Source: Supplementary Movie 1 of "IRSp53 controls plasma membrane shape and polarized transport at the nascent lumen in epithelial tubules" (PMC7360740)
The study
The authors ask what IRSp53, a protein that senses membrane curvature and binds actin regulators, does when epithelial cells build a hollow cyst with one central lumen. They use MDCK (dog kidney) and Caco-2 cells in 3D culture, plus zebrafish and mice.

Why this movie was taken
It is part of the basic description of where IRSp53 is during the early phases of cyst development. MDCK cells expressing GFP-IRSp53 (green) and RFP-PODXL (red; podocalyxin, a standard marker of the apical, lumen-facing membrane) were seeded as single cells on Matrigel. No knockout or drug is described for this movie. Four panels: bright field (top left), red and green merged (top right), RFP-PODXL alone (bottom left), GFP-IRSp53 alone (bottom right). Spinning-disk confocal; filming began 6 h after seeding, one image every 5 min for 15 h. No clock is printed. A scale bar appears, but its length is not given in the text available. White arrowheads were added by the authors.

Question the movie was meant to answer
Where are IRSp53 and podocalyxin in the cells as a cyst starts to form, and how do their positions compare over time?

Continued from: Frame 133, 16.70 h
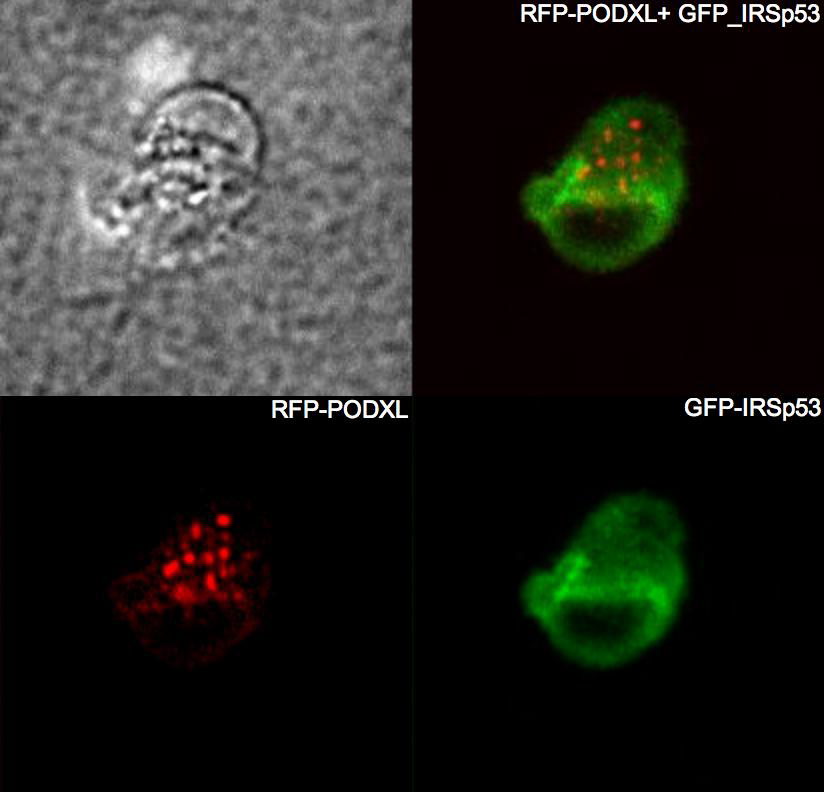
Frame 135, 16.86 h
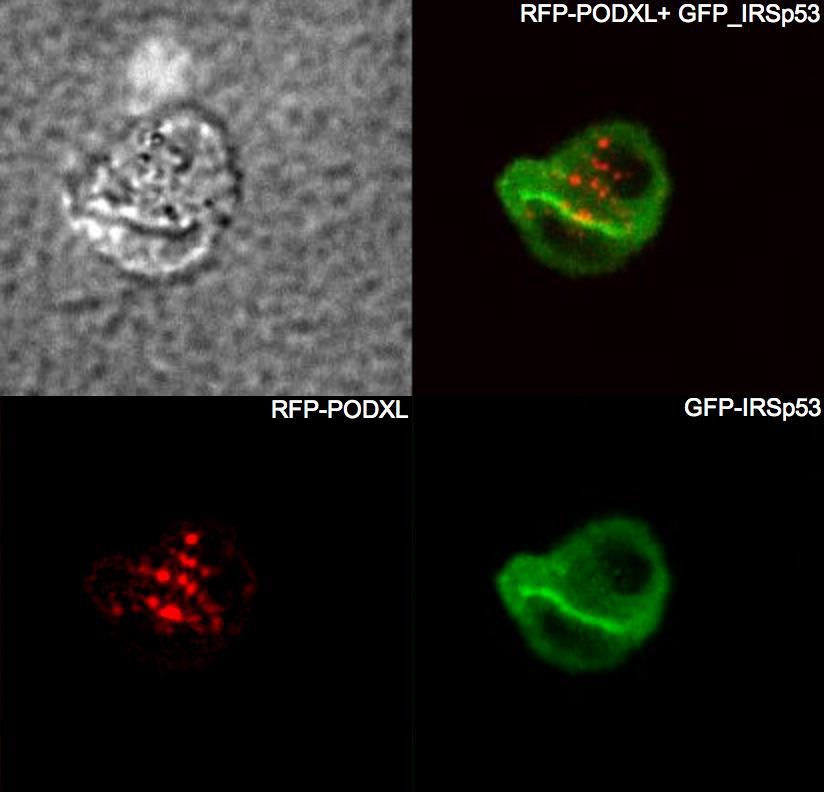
The daughters have kept IRSp53 on their junction, and podocalyxin endosomes are again concentrating beside it. Within about 10 min the blurred IRSp53 zone becomes a sharp line and the faded nucleus returns in the podocalyxin-rich daughter. That rules out nuclear envelope breakdown at 16.70 h and favours tilt or focus change, helped by rotation of the pair. The contact then bends into a shallow S, probably through unequal cortical tension.

Podocalyxin forms a short row along the junction at 16.78 h, which partly condenses into a cluster near its middle by 16.86 h, slightly overlapping IRSp53. Earlier clusters favoured the ends, so this could be a new docking site, but one frame cannot show retention or fusion. Many spots remain deeper in the cytoplasm, and the unsplit IRSp53 line shows no resolved lumen.

A short IRSp53 branch at the lobe's base fades by 16.86 h, leaving the lobe apparently continuous with the podocalyxin-rich daughter; my assignment of it to the other daughter is therefore uncertain.

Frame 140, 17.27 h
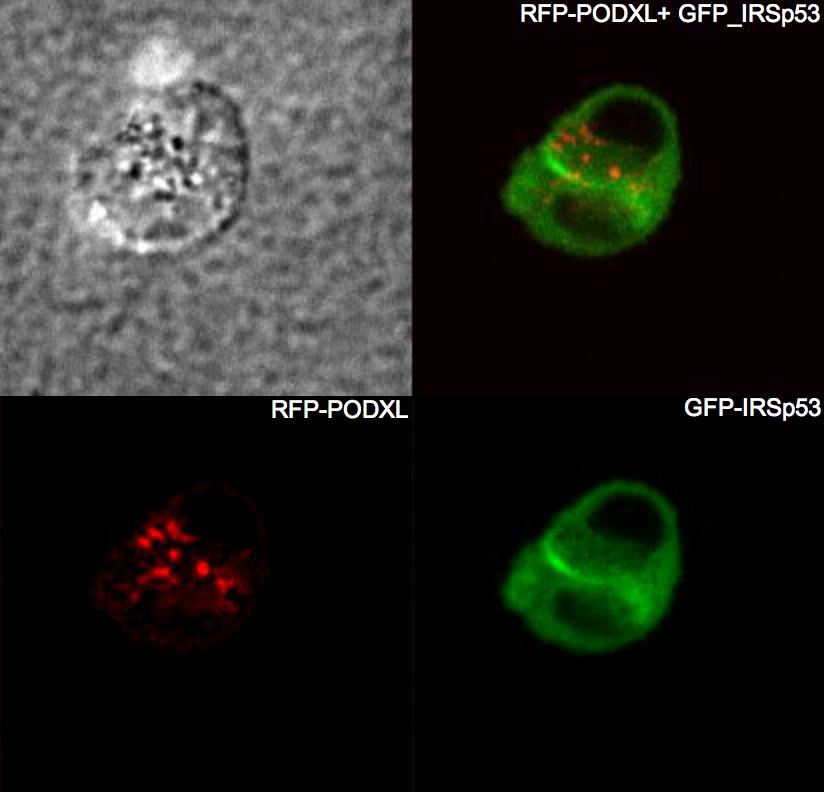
The daughters keep remodelling their junction, and podocalyxin is still moving past it rather than settling there. The mid-contact cluster has broken up by 16.95 h, so that apparent docking was brief. Its endosomes spread through the richer daughter, partly toward the blurred end of the contact, and by 17.27 h many group near the opposite, sharp end, between nucleus and junction. Few overlap IRSp53, and no lumen is resolved.

IRSp53 first forms an arch bowed into the richer daughter, while the far half of the contact softens into a mottled zone, probably tilting out of plane as before. Between 17.19 and 17.27 h the sharp part reverses its curve and meets the surface at the notch. This abrupt switch suggests that the pair rolled, exposing a different section of a curved contact. The lobe now appears continuous with the other daughter, favouring my original assignment. The richer daughter's nucleus shifts to the pole away from the contact and looks larger, which fits a changed section but could also include real nuclear movement.

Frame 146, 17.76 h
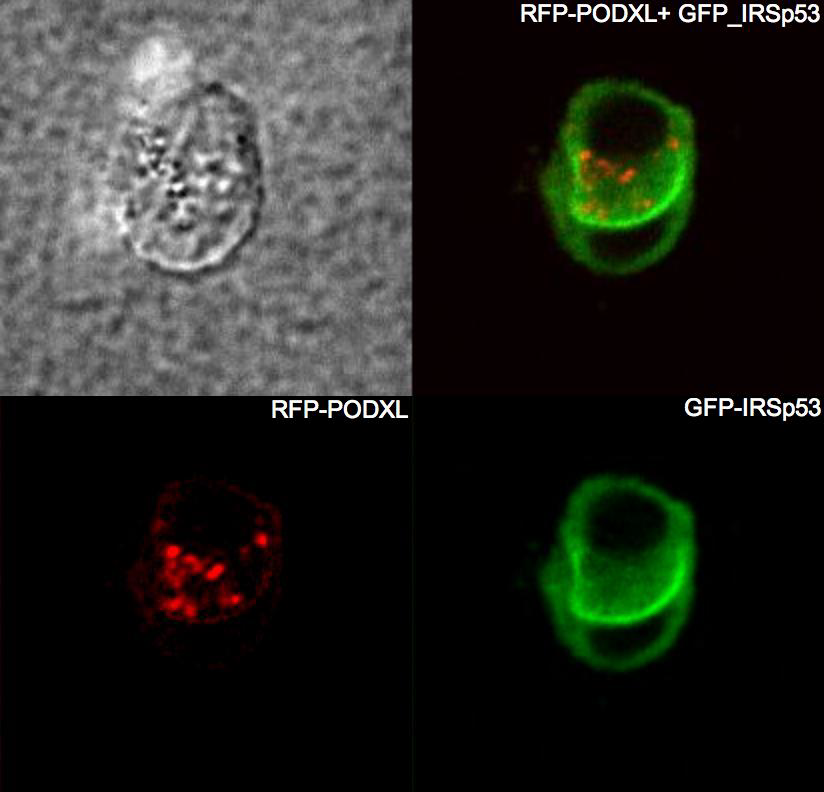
The podocalyxin-rich daughter is now cupped by its sister, and IRSp53 lines nearly the whole cup. Until 17.59 h, IRSp53 is sharp only in a short segment near the notch, while the rest of the contact is a broad mottled zone. Within about 10 min a continuous line appears, sharpest by 17.76 h, running along the base and both flanks. Assembly from scratch that fast is unlikely; rotation bringing a sloping contact upright explains it better, and again argues that IRSp53 had stayed there. The sister's nucleus narrows to a crescent beneath the cup, through compression or a changed section.

Podocalyxin endosomes crowd the short sharp segment from 17.35 to 17.51 h, partly overlapping it, and remain mobile between the richer daughter's nucleus and the cup. By 17.76 h several abut its base and one flank, but most lie inside the cytoplasm; a bright spot near the opposite flank shifts between frames. A faint podocalyxin trace follows the contact, and a similar rim on the free edges drops off inward faster than IRSp53 does, so the rim is probably surface podocalyxin; blur from nearby endosomes could still feed the contact trace. The IRSp53 line is unsplit: the contact is marked, but no lumen is resolved.

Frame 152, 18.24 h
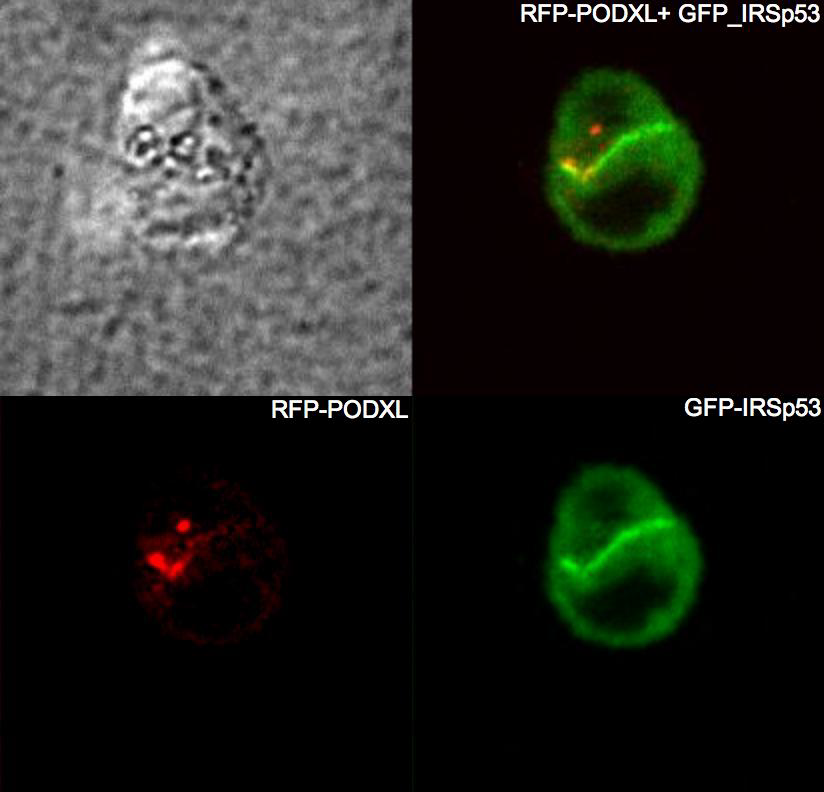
The pair now shows podocalyxin following the shape of the IRSp53-marked contact, though only over one stretch. Until 18.08 h the IRSp53 cup holds, and podocalyxin endosomes keep rearranging between the richer daughter's nucleus and the cup's base, where some line up against IRSp53; one bright spot lingers beside the nucleus and then fades. By 18.16 h the cup has opened into a tick shape, and by 18.24 h it is shallower still, while the sister's nucleus broadens and the richer daughter's shrinks and dims. Cortical tension may have shifted between the daughters, but the nuclei and bright-field granules changing together favour rolling or a new focal plane.

Podocalyxin lines the kink at the contact's short end from 18.16 h, and by 18.24 h most visible podocalyxin forms a V that overlaps IRSp53 there, with one spot left in the cytoplasm. More than half of the bright signal then lies on the IRSp53 line, several times what an even spread would give and the best match of the movie so far. This fits endosomes docking or fusing at a site IRSp53 already occupied, but earlier alignments loosened, and other endosomes may simply be out of plane. IRSp53 still spans the contact as one line, so no lumen is resolved.

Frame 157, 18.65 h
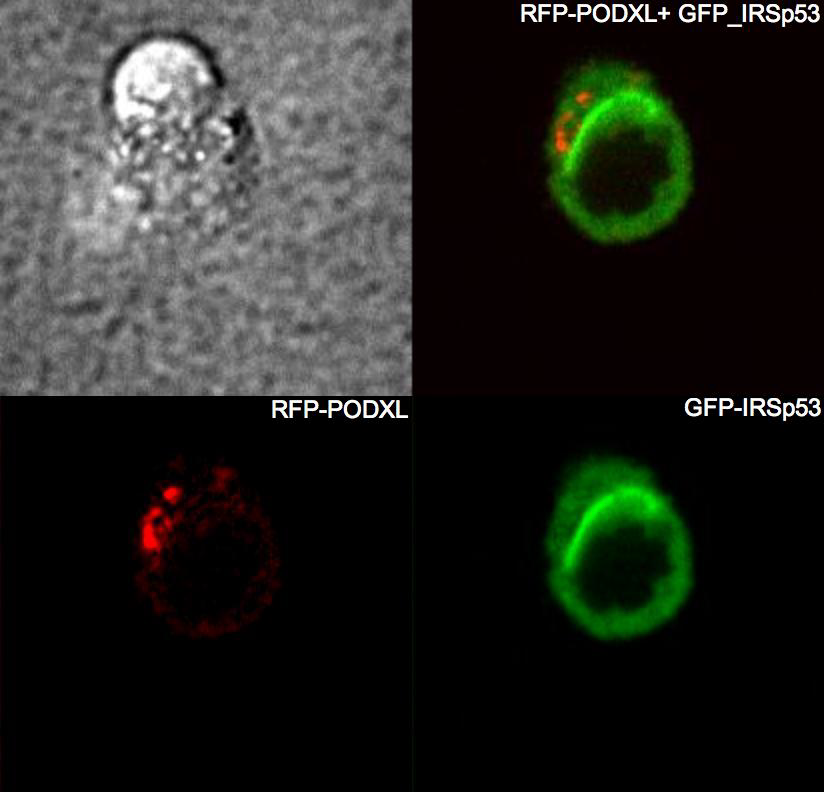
The sister daughter now bulges into the podocalyxin-rich one, the reverse of the cup seen at 17.76 h, and IRSp53 stays on their contact throughout. Its line loses the kink and passes through an S to a smooth arch by 18.65 h. Pressure or cortical tension could drive this, but the sister's nuclear section enlarges and rounds while the other nucleus disappears, so rolling or a focal shift probably contributes.

Podocalyxin still overlaps IRSp53 at the contact's short end at 18.32 h, now as the base of a larger cluster in the richer daughter. By 18.41 h most of that cluster has drawn back into the cytoplasm, but it stays packed beside this end to 18.57 h. The close match therefore lasted about 10–15 min, and the pool lingered longer. By 18.65 h the spots spread up that daughter's flank; one near the contact's far end fades. Local endosome movement fits better than retention at an apical patch.

The richer daughter forms a bright, rounded dome in bright field, perhaps by rising above the focal plane or blebbing. Mitotic entry could also explain its rounding and missing nucleus, but is unproven. No lumen is resolved.

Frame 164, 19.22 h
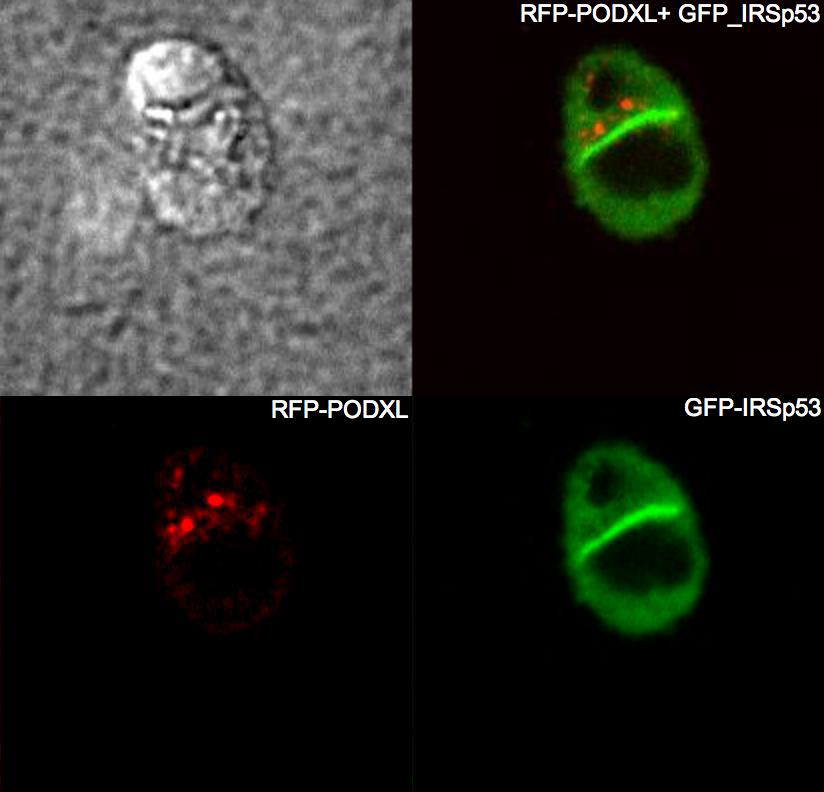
The daughters keep IRSp53 on their contact while its arch relaxes into a nearly straight junction. The arch bowed into the podocalyxin-rich daughter persists through 19.14 h, then flattens within about 5 min as the sister's nuclear section becomes broader and shallower. Cortical tension or pressure may have become more equal between the cells, but so abrupt a change in contact, nucleus and bright-field granules together again suggests rolling or a focus shift.

In the richer daughter, an IRSp53-free area appears faintly at 18.81 h, is clear by 19.05 h and enlarges by 19.22 h. It is probably the edge of an interphase nucleus returning to the plane, which weakens the mitotic reading at 18.65 h; a vacuole remains possible.

Podocalyxin endosomes on that daughter's flank press against the IRSp53 arch and partly overlap it from 18.81 to 18.97 h, another brief visit to the contact. They then gather mainly between the nucleus and the contact. By 19.22 h two bright clusters lie close to the IRSp53 line, with fainter spots near its far end. This fits renewed transport toward the contact, but most signal remains cytoplasmic and no lumen is resolved.

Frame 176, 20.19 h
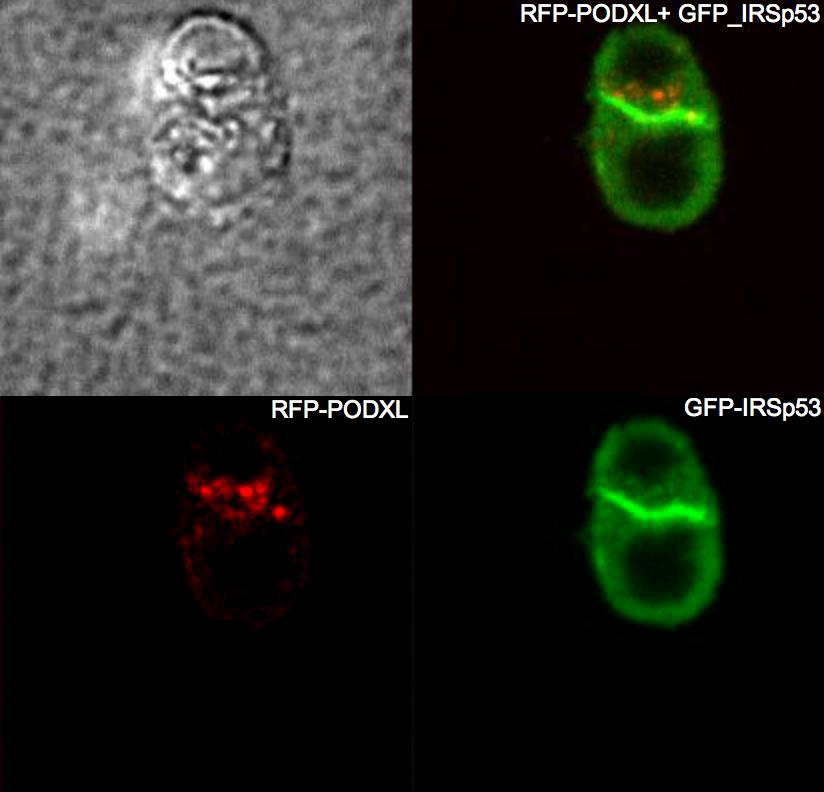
Both daughters now share a clearer common axis, with their nuclei toward opposite poles, the IRSp53-marked contact between them, and most podocalyxin on the contact side of the richer daughter's nucleus. That nucleus is broad and distinct by 19.38 h and largely persists, making a vacuole or mitotic entry at 18.65 h unlikely. In MDCK cells such an arrangement fits apical traffic aimed at the first contact, but nuclear crowding could produce it too.

The contact swings steadily until its slope reverses, and a kink bows into the sister by 20.19 h. Its IRSp53 line stays sharp and continuous, so this turn is probably mostly within the optical plane, with uneven cortical tension bending the junction.

Podocalyxin overlaps IRSp53 near the contact's far end at 19.30 h, then lies in two groups flanking the nucleus at 19.38 h. These dim and scatter by 19.86 h and gather into a band by 20.19 h, when one bright spot again overlaps IRSp53 near the far end. Such returns suggest docking; fusion is unproven. The band still lies mainly in the cytoplasm. The sister holds a few podocalyxin spots of her own along one flank, clearest from 19.62 to 19.86 h. No lumen is resolved.

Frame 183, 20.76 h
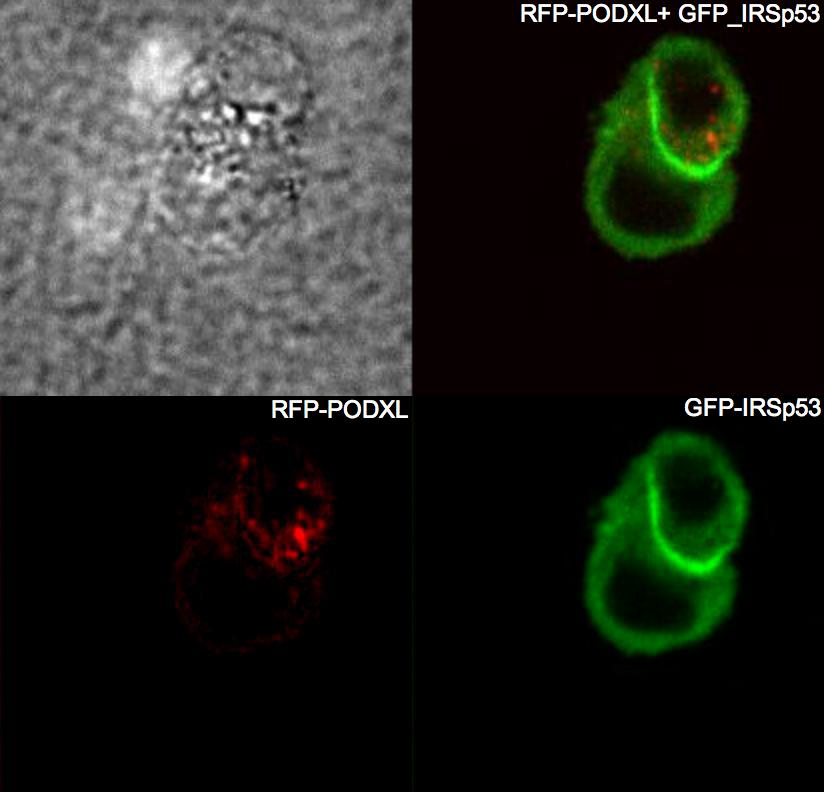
The sister daughter is wrapping around the podocalyxin-rich one again, and IRSp53 stays on their contact as it bends. The kink smooths into an arc by 20.27 h. From 20.43 h one side of the arc steepens until the contact is J-shaped at 20.76 h, with an arm of the sister's cytoplasm along its neighbour's flank. The gradual change and sharp IRSp53 line favour real crawling or unequal cortical tension, though the larger last step, with bright-field detail and the sister's nuclear section also changing, may include rolling. The richer daughter briefly pushes out an angular corner at 20.59 h, probably a protrusion.

Podocalyxin's band and its apparent docking spot disperse within 5–10 min into endosomes around the nucleus. From 20.51 h many regroup near the contact's far end, some close to the IRSp53 line, but the brightest cluster at 20.76 h is still cytoplasmic. Fainter signal in the sister's arm shows where her smaller podocalyxin pool now lies. No lumen is resolved.

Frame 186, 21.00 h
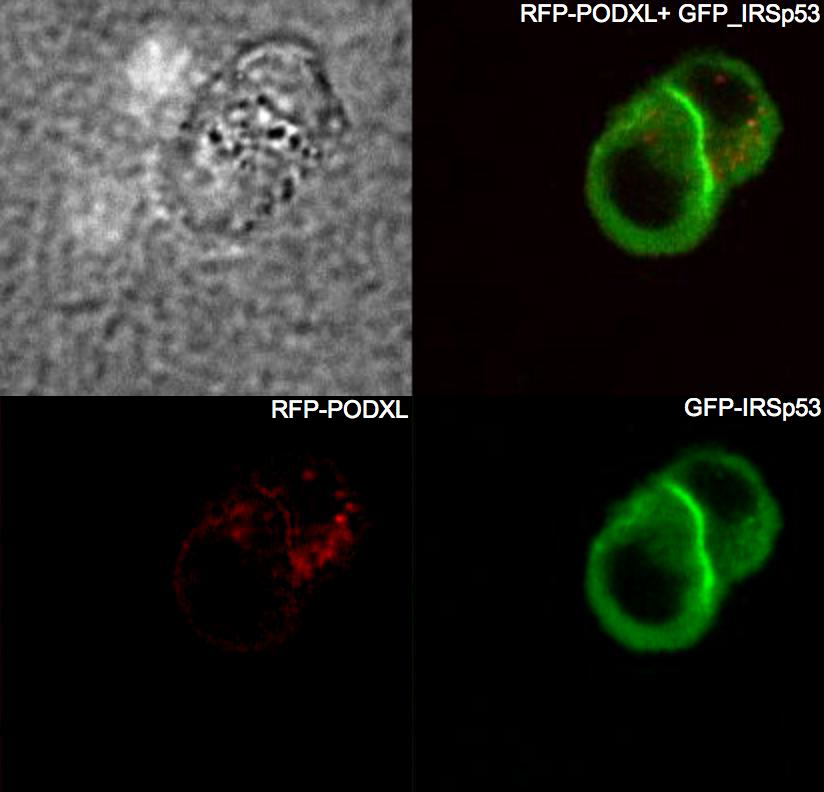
The sister daughter has stopped wrapping her neighbour and now bulges into her, while IRSp53 stays on the contact throughout. The J opens within about 5 min into a shallow bend, becomes a gentle S by 20.92 h, and by 21.00 h bows into the podocalyxin-rich daughter. The sister's nuclear section rounds up as the other nucleus moves toward the outer pole. Shifting cortical tension could drive this, but the abrupt first step, with bright-field detail changing too, suggests some rolling.

Podocalyxin endosomes stay mobile in the richer daughter. Two bright spots near her free edge at 20.84 h give way to clusters between nucleus and contact, and by 21.00 h spots stretch from that edge to the contact's far end. A weaker group lies beside the sister's nucleus. A thin podocalyxin trace now follows the IRSp53 line. The sister's free edge carries a similar rim that fades inward where IRSp53 is as strong or stronger, so the rim is probably podocalyxin on the matrix-facing surface, not bleed-through; the contact trace may be surface protein too, with some blur from nearby endosomes. Fifteen hours into filming, IRSp53 persistently marks the contact, most visible podocalyxin is still in endosomes that visit it, and no lumen is resolved.

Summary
A lone MDCK cell divides to make its first cell-cell contact, the usual site of lumen opening in earlier MDCK work. At 6.00 h GFP-IRSp53 is diffuse in the cytoplasm, while podocalyxin lies in discrete spots, probably endosomes, that later gather and scatter away from the nucleus. The cell rounds up by 9.81 h, IRSp53 brightens along cortical arcs, probably beside the furrow, at 10.22 h, and two daughters are present by 10.30 h. IRSp53 forms a distinct line between them by 10.54 h, seen across the whole contact from 11.68 h. It recurs there to 21.00 h as the junction swings, arches and reverses curvature. Blurred intervals (14.3–15.6 h and around 16.7 h) probably reflect tilt, since the line returns within minutes to just over an hour. Podocalyxin endosomes approach the contact repeatedly, mostly from one daughter. They match it best at 18.16–18.32 h and dwell at one end from about 13.95 to 14.43 h, but no alignment is kept. A faint podocalyxin rim on the matrix-facing edges strengthens after division. The pair shows no resolved lumen by 21.00 h, so the movie covers early steps only.

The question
The movie answers partly. IRSp53 changes from cytoplasmic (6.00 h) to cortical near the probable furrow (10.22 h) and enriched along the daughter contact (10.54 h, clear at 12.49 h), before podocalyxin forms any matching line. It persists there (18.24, 21.00 h), with cytoplasmic signal remaining. The paper's Movies 2 and 3 show IRSp53 on the new contact after division in two other cells. Podocalyxin stays largely in endosomes beside the contact, overlapping IRSp53 locally for minutes to about half an hour (13.95–14.43, 16.30, 18.24 h). Its free-edge rim is not bleed-through, because it does not scale with IRSp53; the fainter trace on the contact is less certain. In other MDCK pairs podocalyxin rises at the contact from about 30 min after anaphase onset (PMC13553070), yet about 60% of doublets still had apical protein at the matrix-facing edge after 24 h (PMC11609601), so this pair is slow but not unusual. The order is clear for this one cell; stable co-localisation at an apical surface, fusion and lumen opening are not shown, and IRSp53's function is untested.

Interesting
1. IRSp53 marks the whole contact soon after division, and its cortical rise starts as the cell elongates. Furrow-derived cortical actin or adhesion might recruit it, rather than apical identity. I am fairly sure of the enrichment and unsure of the cause. Free edges show no IRSp53 peak, so doubled membrane alone is unlikely; normalising to a membrane marker would settle that, and cadherin depletion and I-BAR mutants would test recruitment.

2. Podocalyxin endosomes visit and linger at the contact without lasting retention, while a podocalyxin rim builds on the matrix-facing surface. Transport may mature before docking or fusion does, or the pair may be partly inverted; endosomes leaving the plane could mimic dispersal. Confidence is moderate. Fast volumetric imaging with Rab11 and a pH-sensitive surface podocalyxin reporter would separate docking from fusion; nocodazole would test microtubule transport.

3. One daughter holds most visible podocalyxin after division, so endosomes may be partitioned unequally and delivery may begin one-sided. They sat at one pole before and during mitosis, which would favour this. Confidence is low to moderate, because this is one pair in one plane that also rolls. Whole-volume quantification in many pairs, with photoconverted podocalyxin tracked through mitosis, would test inheritance and its effect on lumen timing.

